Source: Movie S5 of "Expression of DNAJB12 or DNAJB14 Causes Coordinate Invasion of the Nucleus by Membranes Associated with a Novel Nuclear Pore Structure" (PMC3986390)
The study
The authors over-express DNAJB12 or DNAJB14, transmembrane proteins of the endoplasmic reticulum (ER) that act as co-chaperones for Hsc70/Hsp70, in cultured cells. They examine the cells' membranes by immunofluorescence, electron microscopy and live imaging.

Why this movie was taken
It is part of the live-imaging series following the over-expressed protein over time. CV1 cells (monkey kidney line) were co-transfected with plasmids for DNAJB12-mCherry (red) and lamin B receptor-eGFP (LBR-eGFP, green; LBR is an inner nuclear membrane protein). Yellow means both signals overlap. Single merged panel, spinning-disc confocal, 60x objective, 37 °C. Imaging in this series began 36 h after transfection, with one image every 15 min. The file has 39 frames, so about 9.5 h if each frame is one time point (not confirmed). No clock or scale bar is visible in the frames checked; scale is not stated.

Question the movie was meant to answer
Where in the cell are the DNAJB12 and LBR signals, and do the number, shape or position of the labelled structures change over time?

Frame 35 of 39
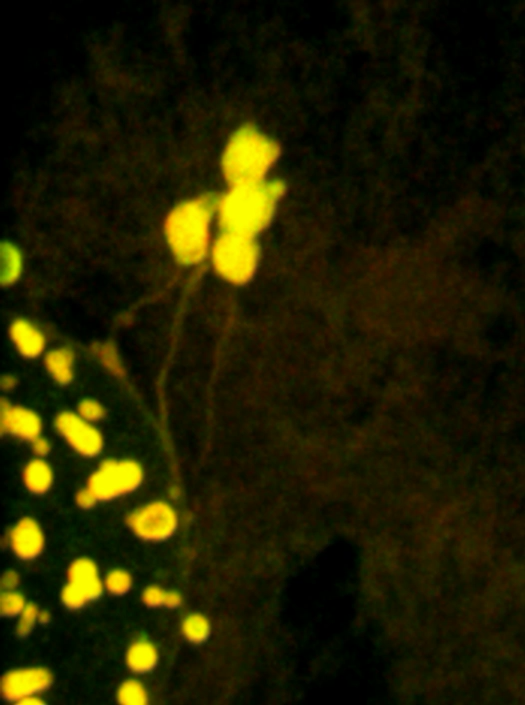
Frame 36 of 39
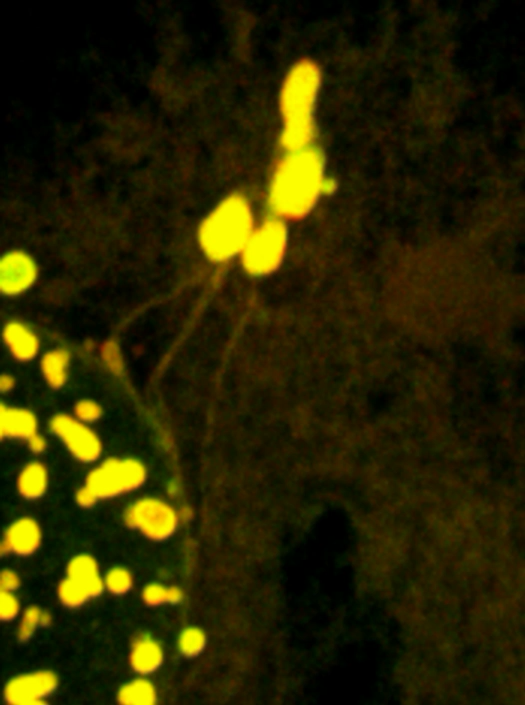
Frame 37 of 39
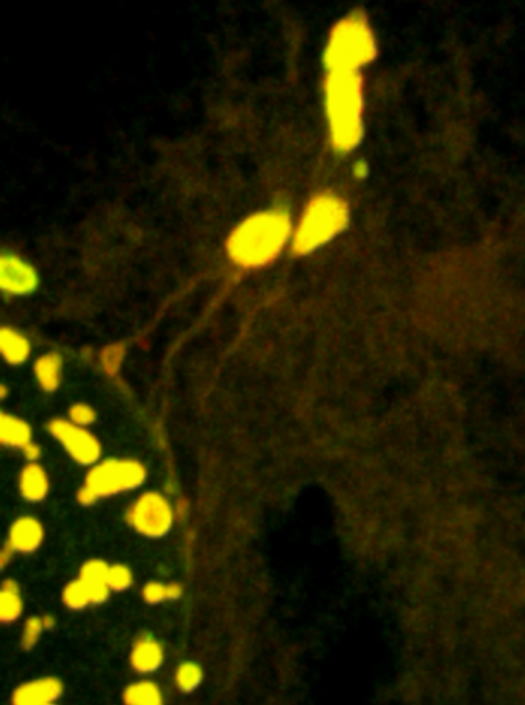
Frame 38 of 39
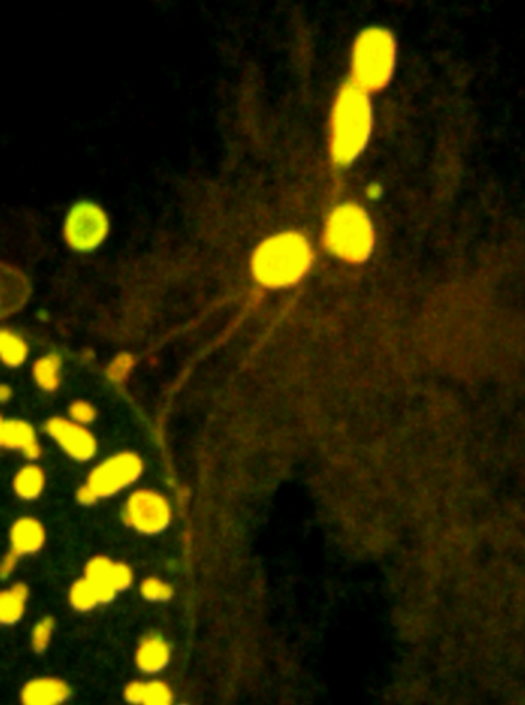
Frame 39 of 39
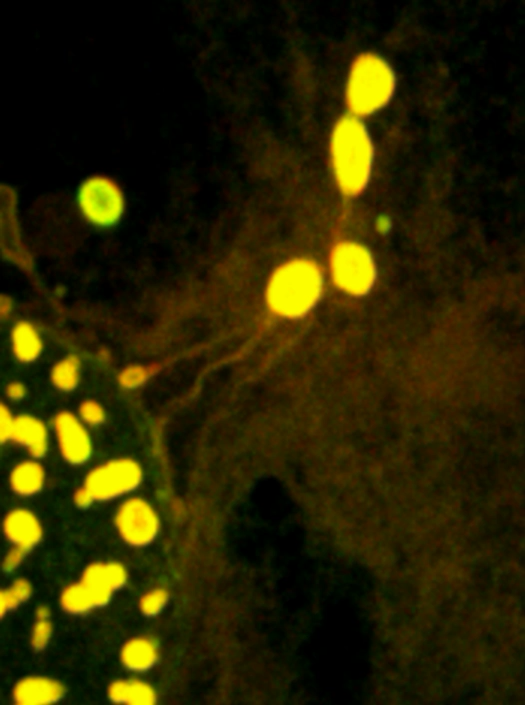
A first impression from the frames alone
Abrupt lengthwise stretching of the chain into two thread-linked pairs, followed by collective recoil. Seen: within one or two intervals the compact cluster opens into an elongated chain. The far-end body becomes a waisted rod, then the middle body becomes a narrow rod and later a spindle. The outer pair separates from the inner pair, with a thread spanning the gap by frames 38-39, and then all members shift back together. Inference: the bodies are deformable and mechanically coupled, and they pass through a pull-and-release episode after hours of slower motion. The outer pair moves farther than the neighbouring ER texture, so bulk flow alone may not explain it and motor pulling at the outer end is possible.

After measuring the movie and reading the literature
Tethered membrane bodies move outward against cytoplasmic flow
In one cell, two of four membrane balloons tied to the nucleus moved outward in a single 15-minute step while the membranes around them moved the other way, and all four then drifted back together with those membranes, so the backward step is not evidence of recoil.

Not tested, and needed for any cause: depth, cytoskeletal labels, faster imaging, and perturbation. What follows is one event in one cell.

Cells over-producing DNAJB12 can push membrane bodies out of the nucleus that stay attached by thin strings. The paper reports these and pictures frame 39 in Figure 7B. The first reader saw a row of four bodies stretch abruptly and recoil.

The stretch is there. From frame 35 to 37 the distance between the middle body and its inner neighbour grew from 50 to 118 px. The middle body became a narrow rod, and a thread is visible in the gap in frames 38–39. But opening began near frame 32, when one body climbed past its neighbour to become the far end, so part of it is a folded row swinging open. A field-wide brightness or focus step at 35→36 spoils size comparisons there.

The ER around the chain was also moving. After subtracting its fitted movement, two of the four bodies still moved outward by about 80–90 px in the 36→37 interval, a third moved less, and the fourth hardly. Changing the template size and channel and resampling gave the same answer for that step. By the Figure 7B bar this is 13–15 µm, though that bar implies a nucleus of about 80 µm and may be wrong. Quiet intervals give 0.4–2.1 µm by the same bar.

Three results limit this. A loose dot beside the chain also moved outward against the ER; measured against the dot, the excess falls to 46–60 px. The two outer bodies lost 15–20% of their area in that step, so movement in depth is possible, and my earlier statement of constant area is withdrawn. The same test cannot be made in Movie S4.

The 'recoil' is mostly shared with the ER and the dot: at 38→39 residuals are 0.3–2.4 µm, although small templates gave wide error limits, and two bodies differed by 3.3–3.5 µm at 37→38. It is better read as movement of the whole cytoplasm, probably a contraction (inference). Mechanical coupling is not shown either: the thread may be an outer body's own nuclear tether.

Movie S4 shows one tethered bleb that also stretches and rounds up, at the image edge. Moving, shape-changing ER bodies are known from plant OSER work (PMC8430881). What remains new is a single measured episode of outward movement against the surrounding ER; motor pulling is a guess.

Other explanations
Local flow or movement in z: a stream around C, D, B and the dot at another depth. For: the dot moves against the ER too; area of C and D falls. Against: C and D outrun the dot by 46–60 px. About 25%.

Broad bulk flow alone: explains A, the sideways shift and most of the backward step; fails for C and D at 36→37. About 5% as full cause.

Unfolding or rotation: in-plane order change seen, so it contributes. A rigid spindle tilting into plane should not lose area or narrow from 51 to 35 px, but touching neighbours inflate f36. About 10% as full cause.

Focus/display step: real at 35→36; cannot produce the 36→37 displacement. About 2%.

Swapped identities at 36→37 (waisted rod splits into C and D, C becomes B, A and B merge): would fit the flow better, but needs area ratios 1.90, 0.61 and 0.58 instead of 0.80–1.06. About 3%.

Separate judgements on parts of the claim. Elastic recoil as cause of the backward step: about 10%; C–B is 118, 110, 114 px, with a small 8 px closing at 37→38, and D and B have 3.3–3.5 µm excess there. Thread is a nuclear tether of C or D passing B rather than an inter-body link: about 50%. Unequal frame spacing would weaken 'abrupt' only.

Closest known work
PMC3986390 (source, opened): same tethered balloons; final arrangement pictured; episode not analysed in what I read.
PMC8430881 (opened, passages): OSER bodies induced by HMG-CoA reductase in plants alternate between ovoid and spherical, small ones migrate along ER strands, nuclear ones may briefly separate from the envelope. Same: deformable, moving, over-expression-induced ER bodies. Differs: plants; no tethered row, and no comparison with surrounding ER movement in the passages read.
PMC7031414 (abstract only): review of cytoskeletal forces in bulk cytoplasm, general background.
PMC3968126, PMC5484543 (abstracts only): DNAJB12/14 foci in SV40 entry, different structures.
Left as new: movement of two tethered bodies against the measured ER movement, 1 event.
Correction: my first version contained stray PMC7028... numbers that no call supports; they are withdrawn.

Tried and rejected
Unmasked ER tracking gave inconsistent shifts; replaced by masked tracking with affine fit. A first drift script failed. Stage drift rejected. Deformation at constant area withdrawn: ratios at 36→37 are 0.80 for C and 0.85 for D, and 35→36 is confounded by focus. Swapped identities rejected on area. Elastic recoil not supported. Thread as proven C–B link not accepted. Seven searches found no report of this episode, which is weak evidence of absence.

